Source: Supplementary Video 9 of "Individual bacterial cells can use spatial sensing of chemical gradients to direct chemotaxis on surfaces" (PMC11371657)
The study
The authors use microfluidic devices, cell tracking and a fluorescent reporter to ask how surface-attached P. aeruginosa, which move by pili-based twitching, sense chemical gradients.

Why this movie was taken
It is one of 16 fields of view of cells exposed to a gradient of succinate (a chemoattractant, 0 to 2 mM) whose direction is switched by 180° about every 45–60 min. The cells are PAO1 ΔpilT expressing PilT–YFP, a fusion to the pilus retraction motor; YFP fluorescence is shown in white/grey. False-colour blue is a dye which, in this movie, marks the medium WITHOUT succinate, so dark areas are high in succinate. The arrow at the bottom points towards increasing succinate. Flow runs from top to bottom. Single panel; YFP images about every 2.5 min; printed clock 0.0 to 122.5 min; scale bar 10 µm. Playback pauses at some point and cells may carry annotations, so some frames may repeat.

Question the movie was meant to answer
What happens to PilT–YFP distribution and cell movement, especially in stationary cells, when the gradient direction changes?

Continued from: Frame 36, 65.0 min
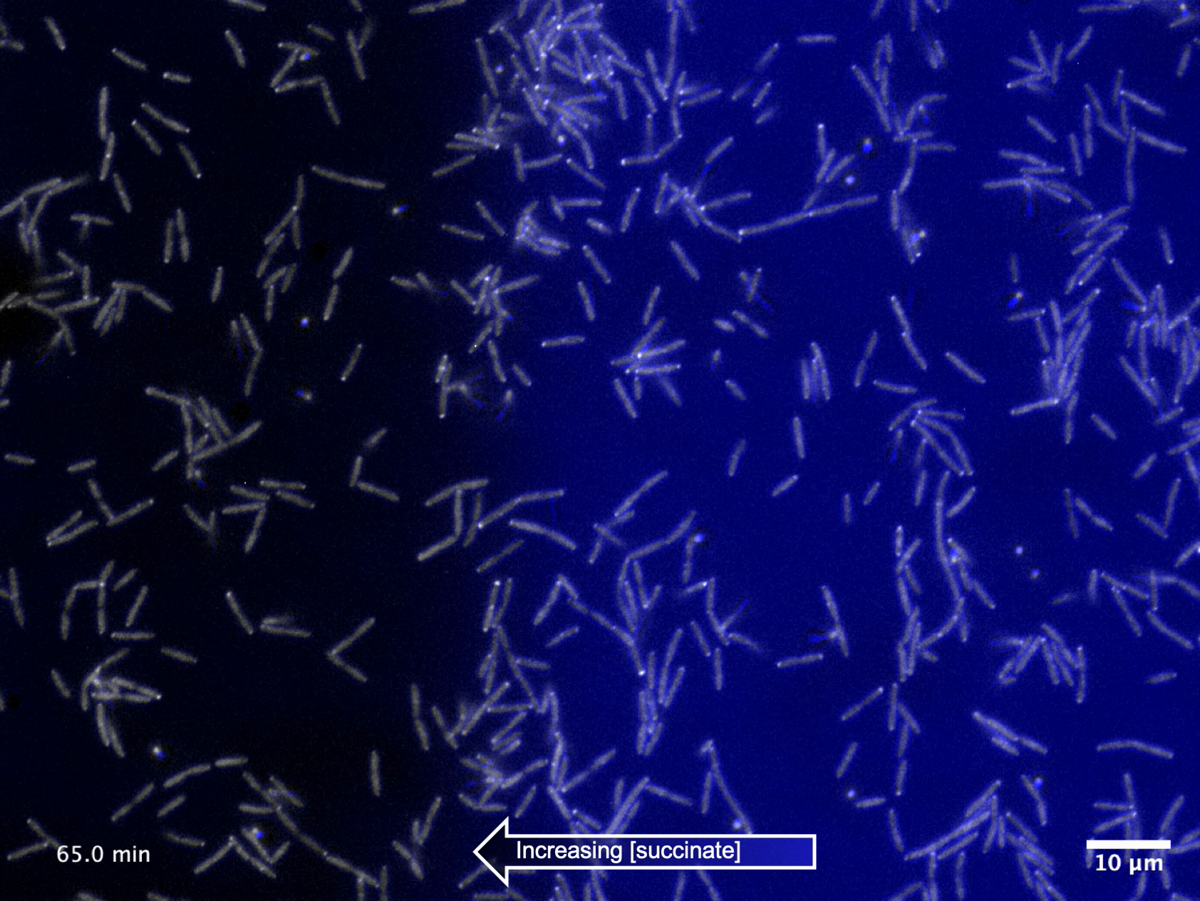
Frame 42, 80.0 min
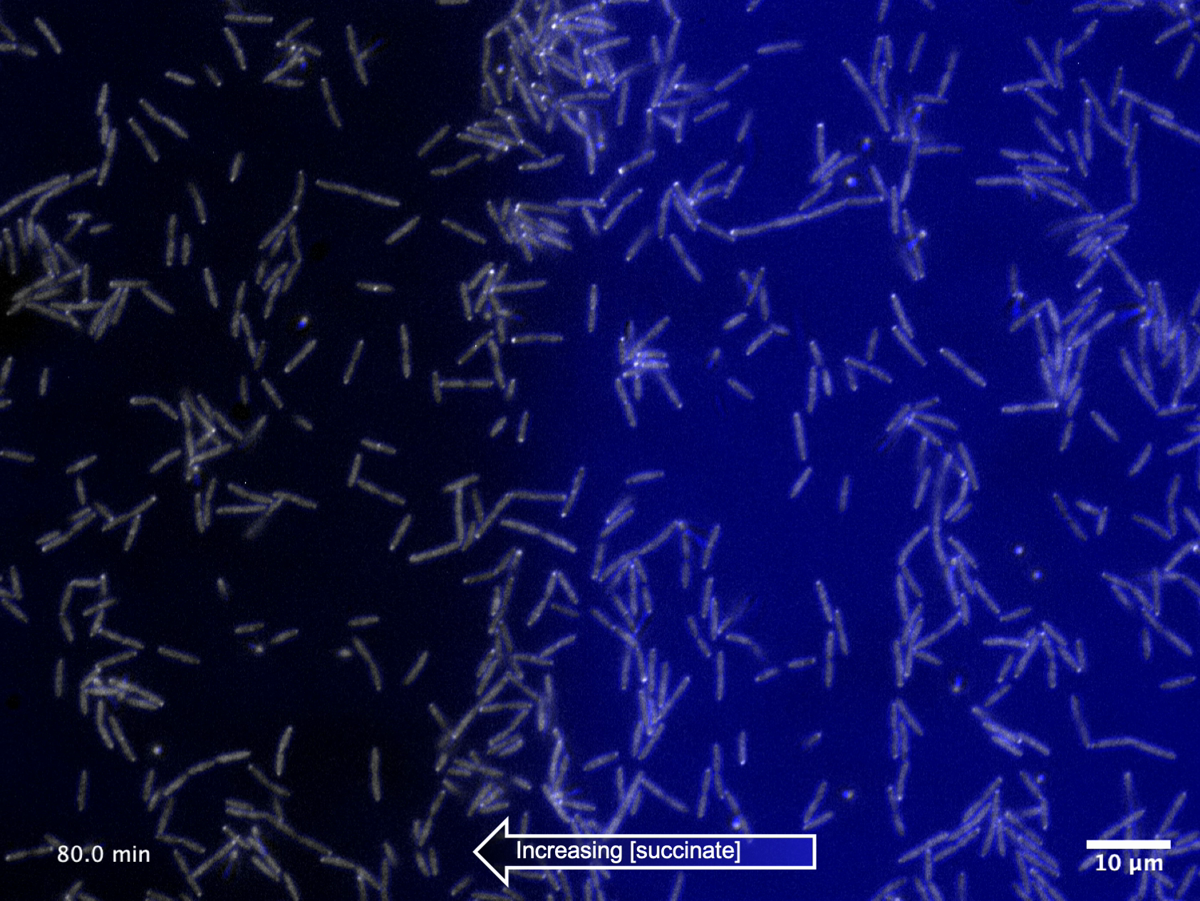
The cells show that the same reversed gradient does not send every mover the same way. On the succinate-rich side, two rods lying almost end to end, possibly recent sisters, travel apart: over 15 min one goes about 7 µm down-gradient and somewhat upstream, the other about 4 µm up-gradient and more than 6 µm downstream. Each leads with the pole facing away from its partner, so polarity inherited at division may outweigh a gradient that is probably shallow there.

Closer to the transition, a hinged pair comes apart by 70 min; one rod creeps about 3.5 µm toward succinate while its partner moves downstream, where flow may help. Just inside the succinate-poor side, an aligned rod advances nearly 4 µm up-gradient with PilT–YFP at its leading pole. A rod leaving the star instead runs about 14 µm, mostly downstream, in the last 7.5 min, also with a bright leading pole; at that speed flow probably carries it, so a PilT-bright front alone does not show that pili pull. Nearby, some cells blurred at 65 min settle flat again.

Many stationary rods keep their foci, and I see no common repolarisation. The transition again moves a few micrometres into the succinate-poor side, raising succinate for cells there.

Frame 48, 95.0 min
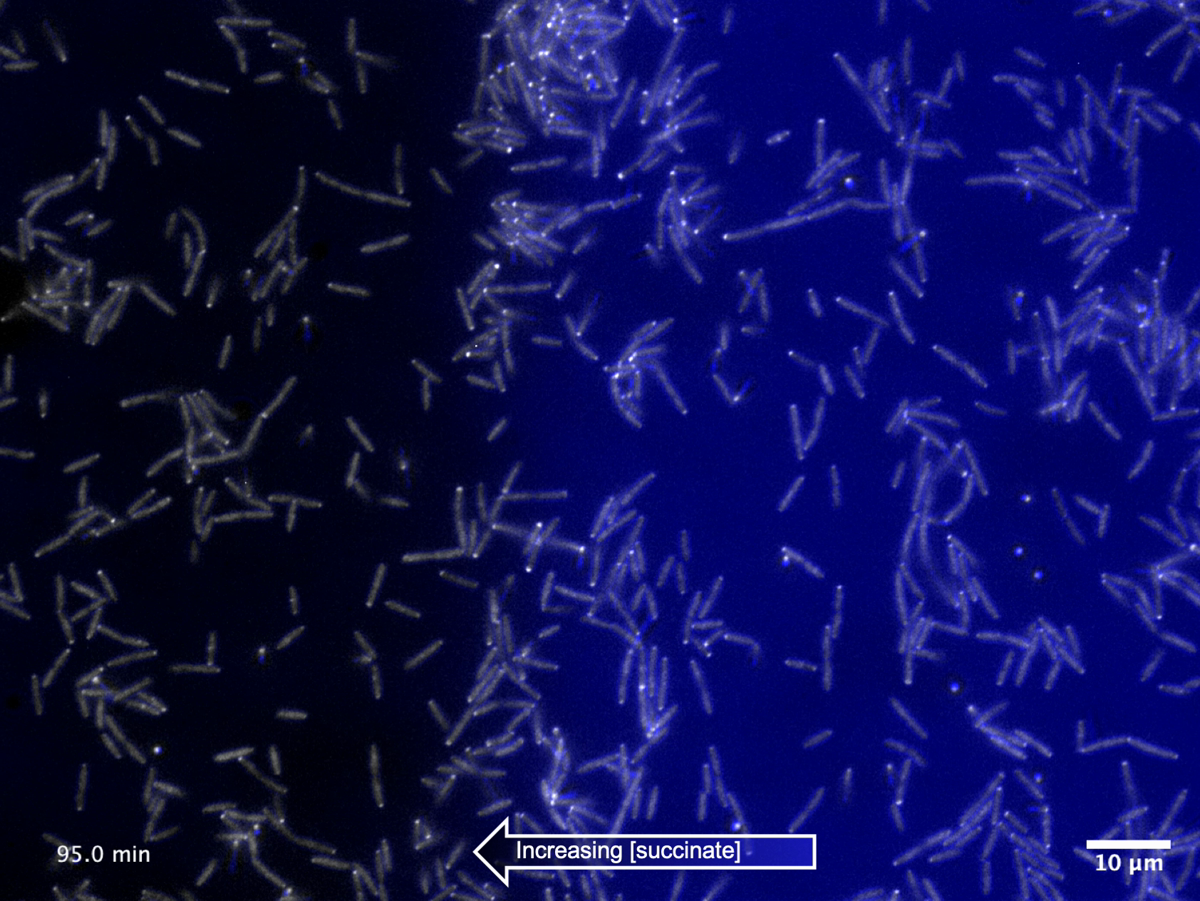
Succinate-poor medium advances several micrometres into the succinate-rich side, so cells at the transition experience falling succinate even if they stay put. In the dense upstream cluster and nearby rosettes, PilT–YFP foci become more numerous and brighter, most clearly by 92.5–95 min. Motor may be gathering at poles, but the foci share no common side, and crowding or a better focal plane could produce the same look, so this is not evidence of repolarisation.

On the succinate-rich side, a rod lying along the gradient creeps about 3.5 µm up-gradient in small steps. I see no clear PilT–YFP focus at its leading pole; its most obvious focus starts near midcell, perhaps at a forming division site. Nearby, a long rod barely travels but lengthens by about 1 µm, so cells keep growing where they sit, and two separate rods join into a V. Within the succinate-poor region, the star of rods tightens into a fan with PilT-rich poles at its hub, probably through contact and pilus pulling.

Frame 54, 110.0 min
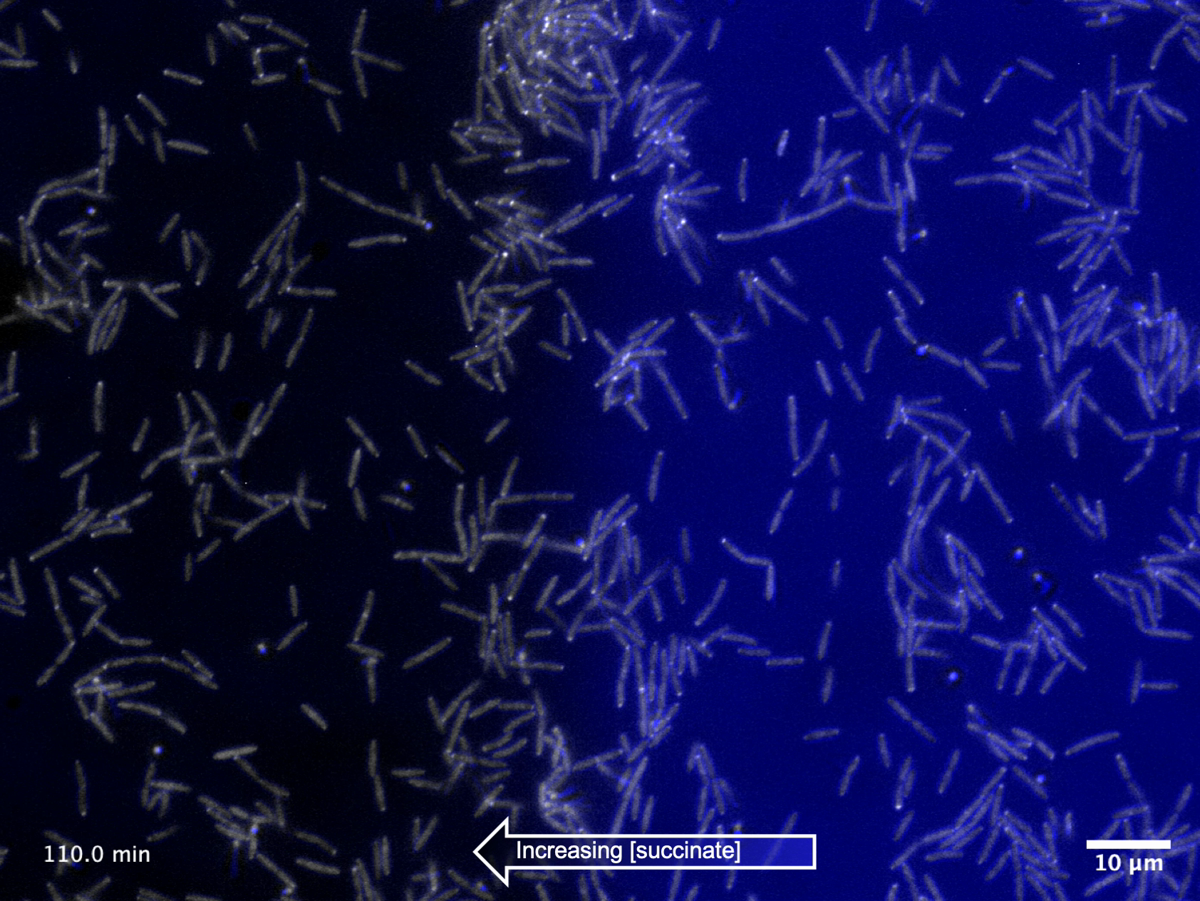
The cells at the transition get a rise in succinate without having to move: the medium boundary drifts roughly 8 µm into the succinate-poor side, mostly after 105 min, while the gradient keeps its direction. The bright PilT–YFP foci in the dense upstream cluster and rosettes fade over the same few minutes. Foci also weaken deep in the succinate-poor region, and crowded rods look sharper and flatter, so a focal change probably explains much of the fading. It also weakens the case that the brightening at 95 min was motor recruitment.

Within the succinate-poor region, one rod apparently advances at least 5 µm up-gradient, starting with a bright PilT focus at its leading pole, and ends hinged to an upright rod. That fits pili pulling there. Another rod separates from a cluster and climbs about 2 µm against the flow, so movement is still not uniformly chemotactic. Many rods stay put, with no common repolarisation visible.

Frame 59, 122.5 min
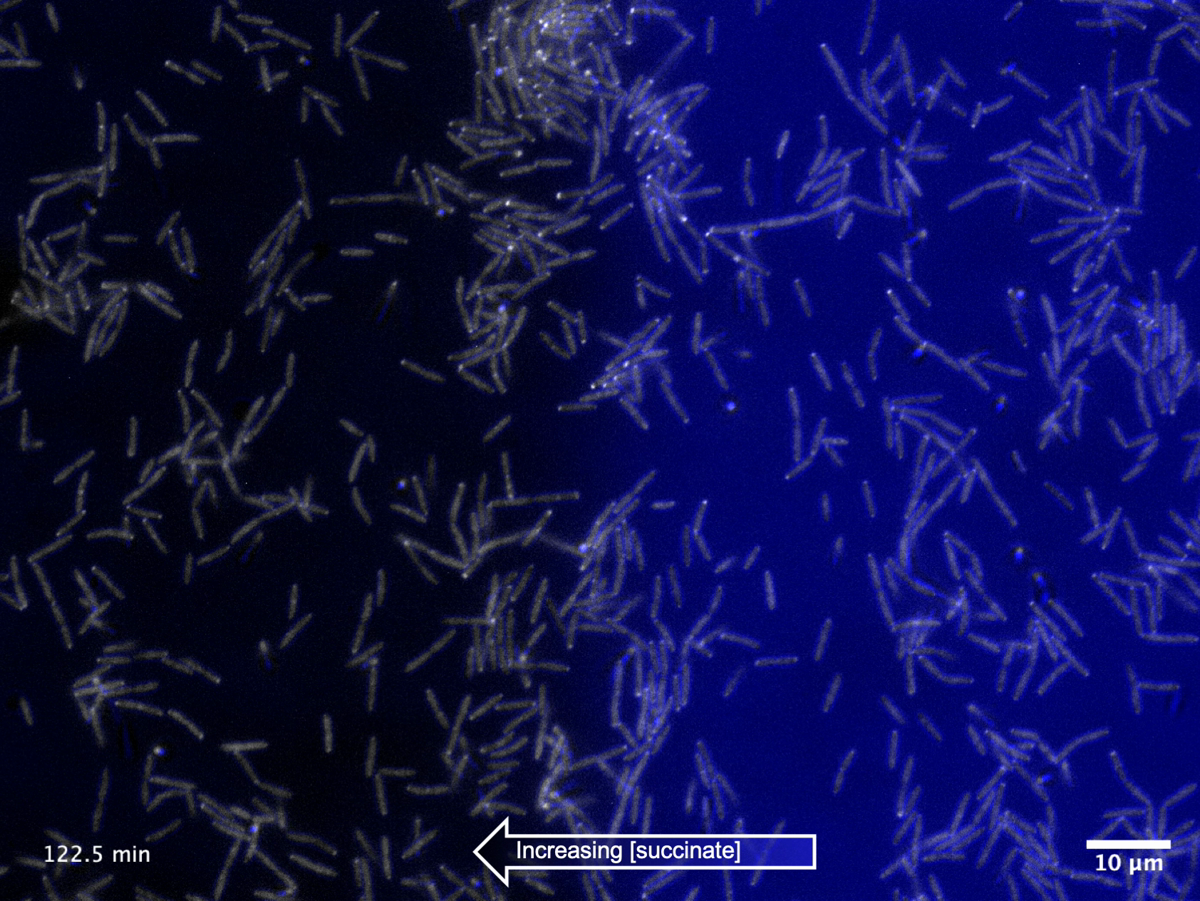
Cells along the transition end the movie with more selective movement toward succinate, while the population stays mixed. In the rosette just inside the succinate-poor side, rods settle into a flatter, more parallel stack, and from about 117.5 min one edges out of its up-gradient side by a few micrometres. PilT–YFP foci sharpen in this stack, some near up-gradient ends, which fits pili pulling there, though better focus would also sharpen them. Nearby, a solitary rod first swings round, then slides a few micrometres up-gradient and downstream into a neighbouring cluster; flow may have helped.

The rod that had ended hinged to an upright neighbour lets go of it by 112.5–115 min. The two had met as separate cells, so this is a contact breaking, not a division. On the succinate-rich side, a long cell or undivided pair swings to lie along the gradient, so cells can align without travelling far.

The gradient keeps its reversed direction to the end. Most stationary cells still show no common repolarisation; the clear cases came cell by cell in the first half hour or so after the switch, and most foci away from the crowds are now too faint to score.

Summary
These surface-attached P. aeruginosa twitch by extending type IV pili and pulling them back with PilT, so PilT–YFP shows where retraction motor collects. From 0 to 12.5 min, in the first gradient, rods pivot, slide or stay put, with foci at one, both or neither pole. At 15 min one undyed stream fills the field, probably bathing every cell in succinate-rich medium, and by 17.5 min the cells sit in the reversed gradient, which keeps its direction to 122.5 min. They do not turn together. One long, nearly stationary rod near the transition loses the focus at its old up-gradient pole and gains one at the new one between 17.5 and 32.5 min; it divides, and its up-gradient daughter then moves about 7 µm toward succinate. Another rod keeps the polarity it had and travels about 25 µm up-gradient by 65 min, PilT-rich pole leading. Others move down-gradient or along the flow, and many stay put. Meanwhile cells lengthen and divide, the population becomes denser, and the transition wanders by several micrometres, changing succinate for stationary cells too.

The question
Stationary cells can repolarise after the gradient direction changes, without first travelling. The clearest case takes 10–15 min, and its two poles change in opposite directions, which a simple focus change would not readily explain. A second rod loses its old focus while nearly still, then creeps up-gradient; a third becomes bipolar rather than switching. Three bipolar cells marked "incorrect" move down-gradient, and several marked "correct" move up, so the labels do seem to score response direction. Across the field the bias is modest: of tracks moving more than 1.5 µm along the gradient, about three in four go up after the reversal, against no bias before it. Drift downstream is as common, and the tracks cover mainly isolated rods. Averaged over all rods, PilT shows no convincing shift of side. The movie does not show what the cells sense: medium levels also changed at the switch, and no control lacks the gradient.

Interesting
Four of nine bipolar cells are labelled "incorrect", against one of seventeen others. Two established motor pools may compete, making polarity harder to redirect. Confidence is low: the sample is small and selected. Test by scoring all stationary cells blind, by initial polarity.

At 65–80 min, two nearly end-to-end rods, possibly sisters, lead with outward-facing poles in opposite directions. Division may set polarity that temporarily outweighs the gradient. The movement is fairly clear, their kinship is not. The repolarising cell also divided as it moved, so test by tracking lineages and measuring bias against time since division, with and without a gradient.

By about 120 min, foci per area of cell have fallen to roughly a third among scattered rods, but to about two thirds in the upstream crowd. Contact may help keep PilT at poles, but focus, bleaching or dilution by growth could explain the difference, so confidence is low. Test with z-stacks, a polarity-independent membrane marker, and varied cell density in uniform succinate.

